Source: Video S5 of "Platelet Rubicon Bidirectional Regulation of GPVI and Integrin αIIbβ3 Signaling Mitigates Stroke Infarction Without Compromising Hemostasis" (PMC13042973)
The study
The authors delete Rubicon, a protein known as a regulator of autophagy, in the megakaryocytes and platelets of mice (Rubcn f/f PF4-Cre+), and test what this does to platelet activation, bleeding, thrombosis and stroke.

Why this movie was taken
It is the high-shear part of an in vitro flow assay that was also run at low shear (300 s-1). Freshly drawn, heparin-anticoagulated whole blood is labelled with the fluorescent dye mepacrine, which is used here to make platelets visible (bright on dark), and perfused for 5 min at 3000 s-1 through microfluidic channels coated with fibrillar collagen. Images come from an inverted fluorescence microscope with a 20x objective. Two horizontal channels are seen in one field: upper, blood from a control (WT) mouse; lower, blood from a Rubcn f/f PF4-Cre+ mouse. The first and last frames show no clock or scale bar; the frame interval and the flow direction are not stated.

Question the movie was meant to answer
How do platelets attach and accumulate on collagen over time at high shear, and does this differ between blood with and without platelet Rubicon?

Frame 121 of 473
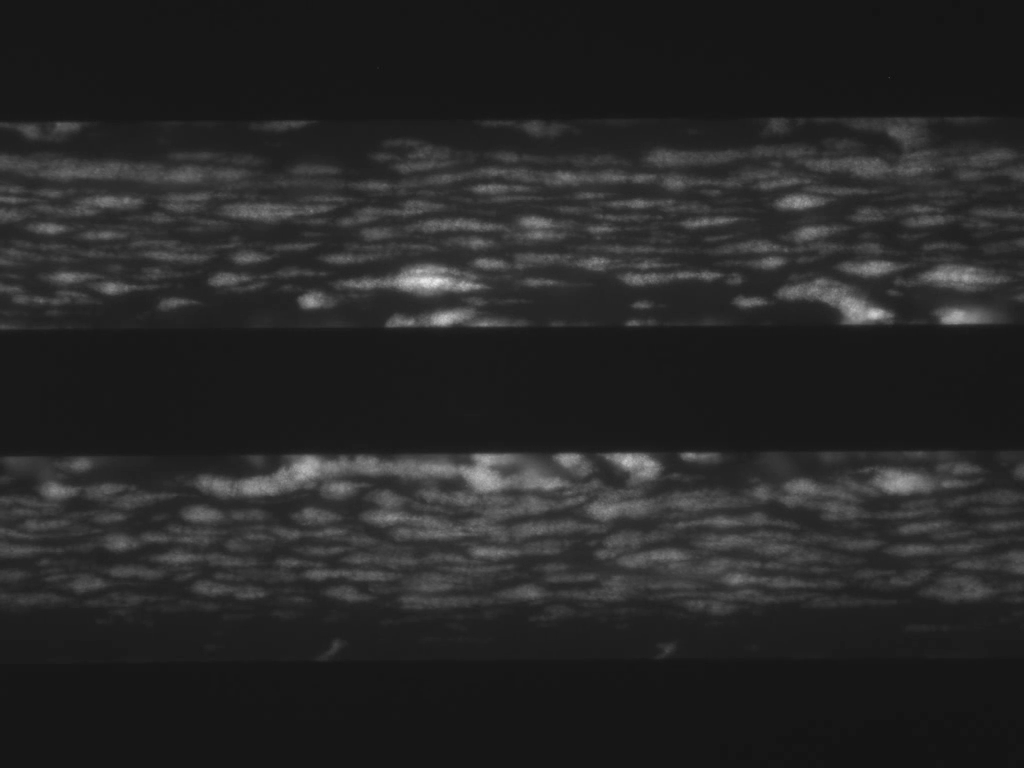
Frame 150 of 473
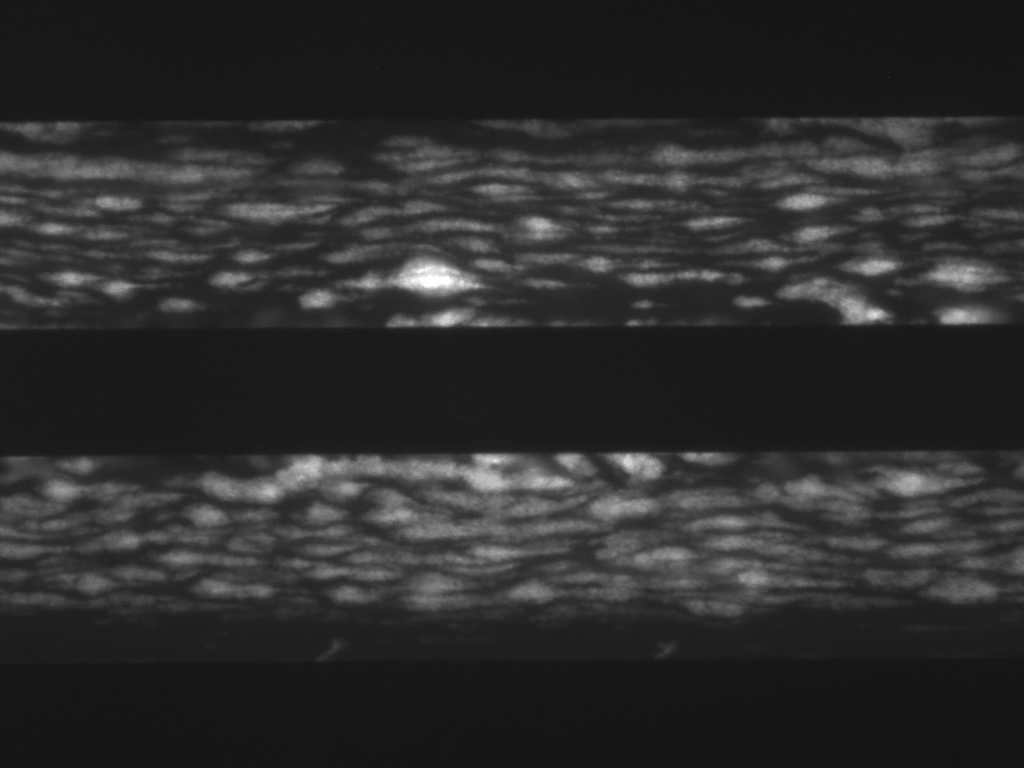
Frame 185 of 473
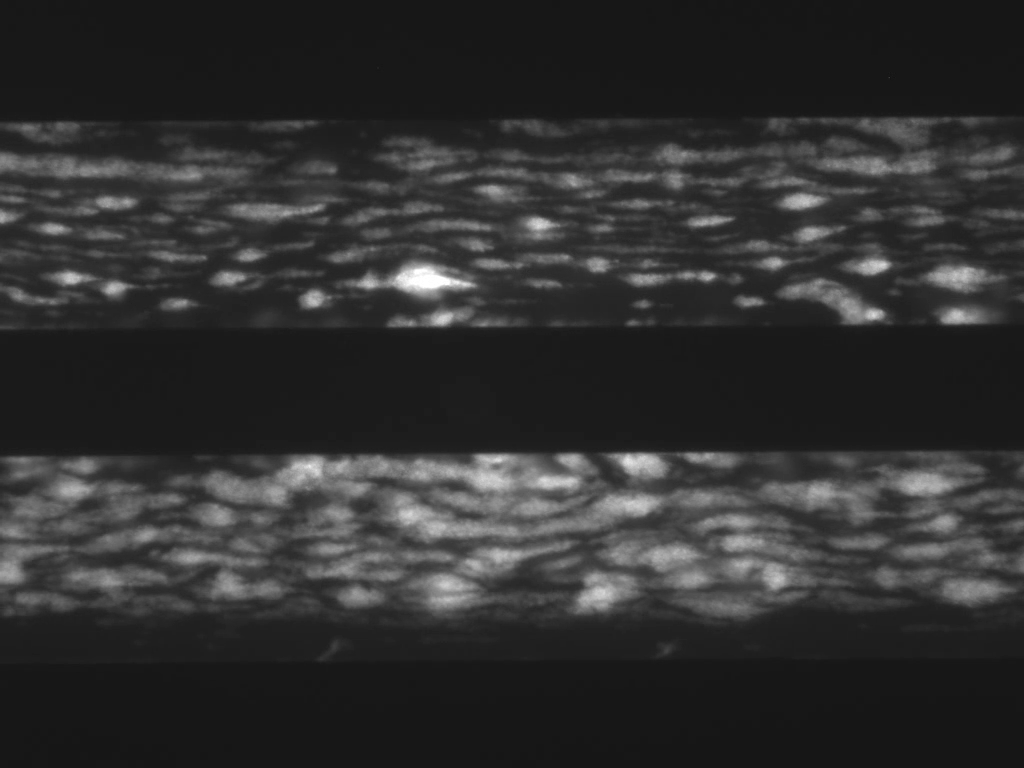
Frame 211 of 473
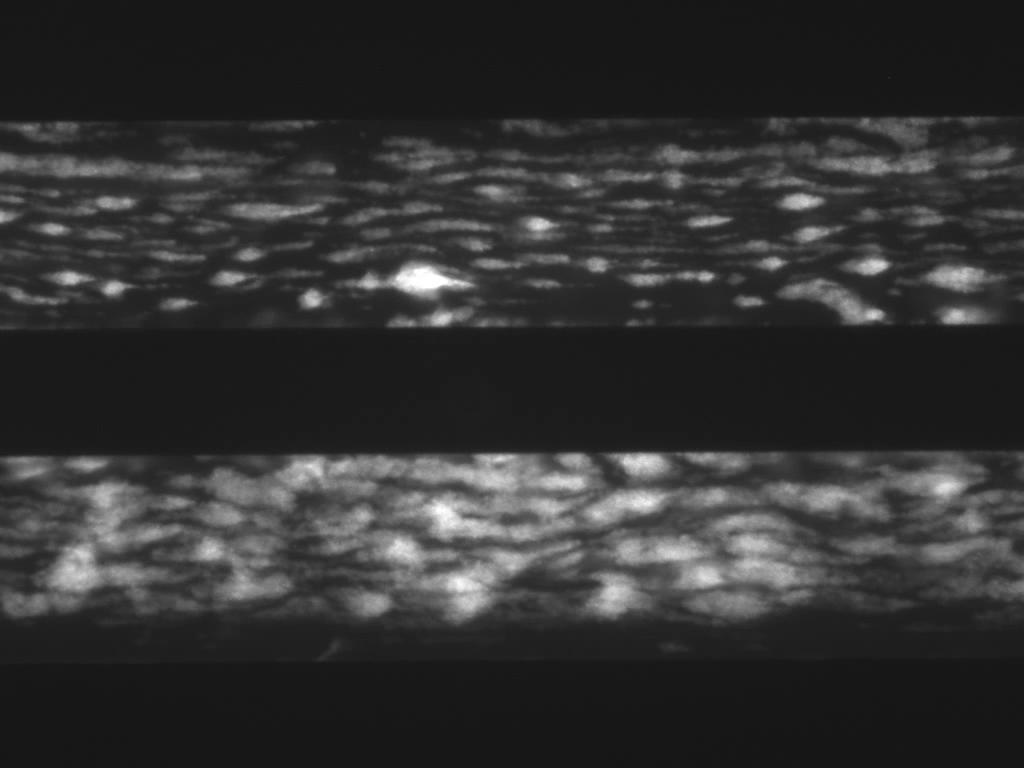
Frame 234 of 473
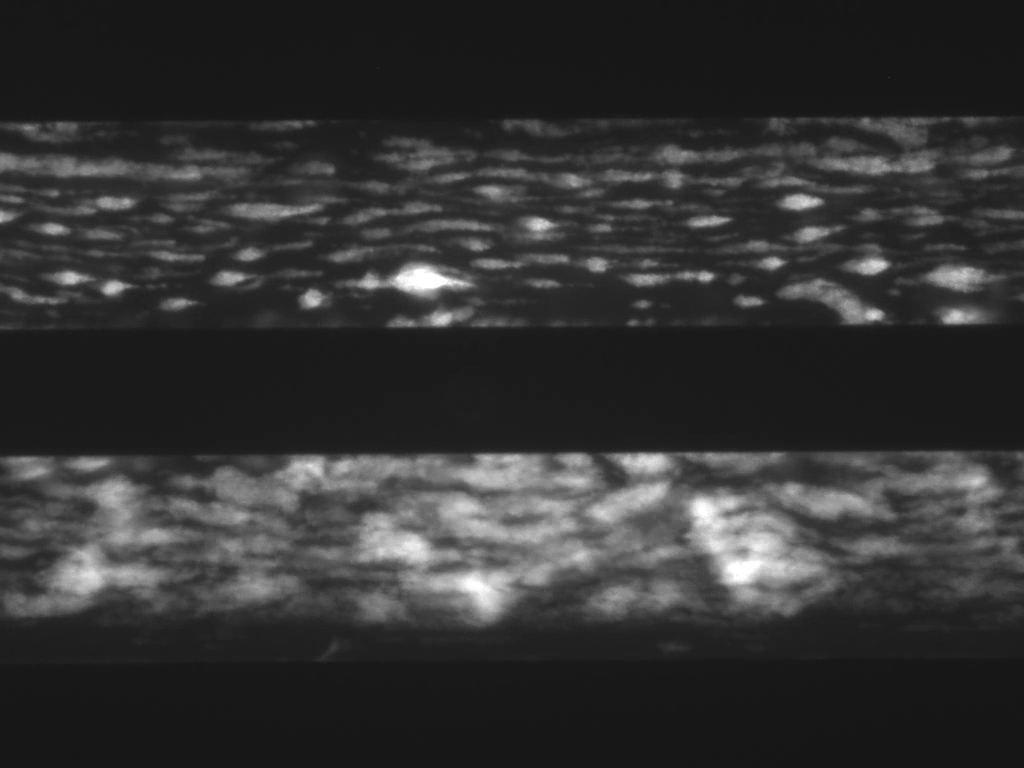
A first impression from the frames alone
Control growth stops and aggregates slim and recoil together, so the genotype comparison loses validity in mid-run. Seen: between about 152 and 166 the broad control mound becomes a bright spindle with a thin downstream tail, gaps between small deposits darken, and the pattern then hardly changes to the end. Earlier notes recorded slow single cells in the control gaps later on. Inference: control flow fell, probably through blockage or pump failure outside the view. This matters beyond quality control, because the endpoint (dense control, sparse mutant) is opposite to the state at 150-219 and would be read as failed adhesion without Rubicon. The collective recoil also works as an accidental flow-stop experiment on thrombus elasticity and contraction.

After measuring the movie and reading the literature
Control blood flow failed partway through recording
About a third of the way through this one high-shear movie, platelet clumps in the control channel sprang back upstream and stopped growing, and later the free cells there could be followed creeping along, so the control was no longer under the stated flow when its stable clumps were compared with the mutant's unstable ones.

First, what could not be tested: there is no pump log, no beads, and no direct flow reading in the control between frames 155 and 205. The evidence is one movie with one lane per genotype.

Platelets on collagen at high shear build mounds that are dragged downstream while they grow. Both lanes did this to frame 152, with equal brightness at 151. At 154-155 the control alone broke: growth stopped, and deposits moved upstream in 81-87% of 171 windows while the mutant kept moving downstream in the same images. Over the whole movie such lane-wide recoil occurs in 5 of 205 control steps, all at 155-163. Stage, focus and lamp are thus excluded. The first reader's observation stands, except that the mound's tip predates the event and slimming is gradual.

Did flow fall? Later, certainly in practice: 8 of 8 distinct tracked cells moved at 0.55-1.4 px per frame at 260-430, far too slow for 3000 s-1. But it fell in stages. Cells moved at a median of 17 px per frame at 206-250, and faster again after 437; at 161-205 none could be followed although all 10 spiked test cells were found. So "flow stopped at 154" is too strong. A sudden loss of drag then, followed by near-arrest from about 253, fits best.

Evidence against: individual speed changes beat chance in only 2 of 5 cells at each transition, and one object slid at about 1 px per frame before the break. Rolling is therefore not fully excluded for single cells, but does not explain the epochs.

Blockage outside the view is the likeliest cause, and elastic relaxation the likeliest recoil mechanism; both are inferred and untested here.

The mutant shows the same recoil once, at 229-232, followed at once by a surge and mass detachment. This sequence is seen; that the stall caused the detachment is untested, and later mutant losses occur without it.

Fig. 2I resembles this recording and labels it 3000 s-1; its WT panels from 120 s would fall after the break. The passages read and the full supplement text mention no flow interruption. Up to 150 s the mutant is denser in this movie, unlike the mean in Fig. 2J. The group result, 8 and 9 runs with in vivo support, is not refuted. What fails is narrower: this movie cannot show that control thrombi withstand 3000 s-1 late in the run.

The two low-shear movies show no abrupt reversal. Retraction after flow arrest is known (PMC7596481); only this unreported instance and its effect on one figure are new.

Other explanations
(1) Growth limit plus active contraction under steady 3000 s-1: about 3%. Against: 8 of 8 tracked cells near 1 px/frame later, and 0 of 205 comparable steps elsewhere in the control lane.
(2) Contraction or maturation starts the recoil at 154, with the flow fall only by 206-253: about 7%. For: no direct flow reading at 161-205. Against: reversal within about two frames, and growth stopping with it.
(3) Stage, focus or lamp: under 1%. Mutant lane +0.20 at 154-156, background steady, displacement in y near 0.
(4) Compression or splice: under 2%. The 12-frame spikes affect both lanes; the recoil is one-lane and sustained.
(5) Slow cells are rolling or crawling on the surface: about 8% as sole account. For: individual speed switches were confirmed in only 2 of 5 cells at 254 and 2 of 5 at 434. Against: the population changes speed by epoch, 17, then about 1, then 6 px/frame, and 5 of 5 long tracks share start and end frames.
(6) Pump failure common to both lanes at 154: about 3%; the mutant keeps drifting and growing.

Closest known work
Nearest: PMC7596481 (opened, passages). Platelet-rich clots formed above 3000 s-1 shrink after flow arrest, and its authors name contraction and elastic spring-back from lost drag. Same: retraction after loss of flow. Different: occlusive stenosis clots, arrest known. Left as new: recoil used to reveal an unreported flow fall in one published comparison. It cites Muthard & Diamond 2012 (not found by a check, not opened): abrupt arrest raises contraction rate 5-6x.
PMC6416331 (opened, passages): contractile force of platelet aggregates against drag; no accidental arrest.
PMC6915499 (opened, passages): blood escapes from occluding to open channels in multichannel devices; no recoil readout.
PMC6499828 (opening of abstract only): clot mechanics under shear.

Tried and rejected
A check failed on a library argument; rewritten as a check. Residual variance did not separate epochs. The lagged velocity spectrum is dominated by growth and creep before 155 and very weak at 175-250 (r 0.005-0.045). The first slow-track detector gave 25 hits in every epoch because its list was capped, including z=32 for a sliding deposit before the arrest; its counts are not used. My earlier claim that all cells change speed together is narrowed to 5 of 5 long tracks sharing start and end frames, with individual switches confirmed in 2 of 5 at each step. My earlier wording that flow nearly stopped at 154 is withdrawn: a check found cells at median 17 px/frame at 206-250. A second exponential added nothing, so contraction could not be separated. Control deposits drift slightly back downstream after about frame 250, against ongoing contraction.

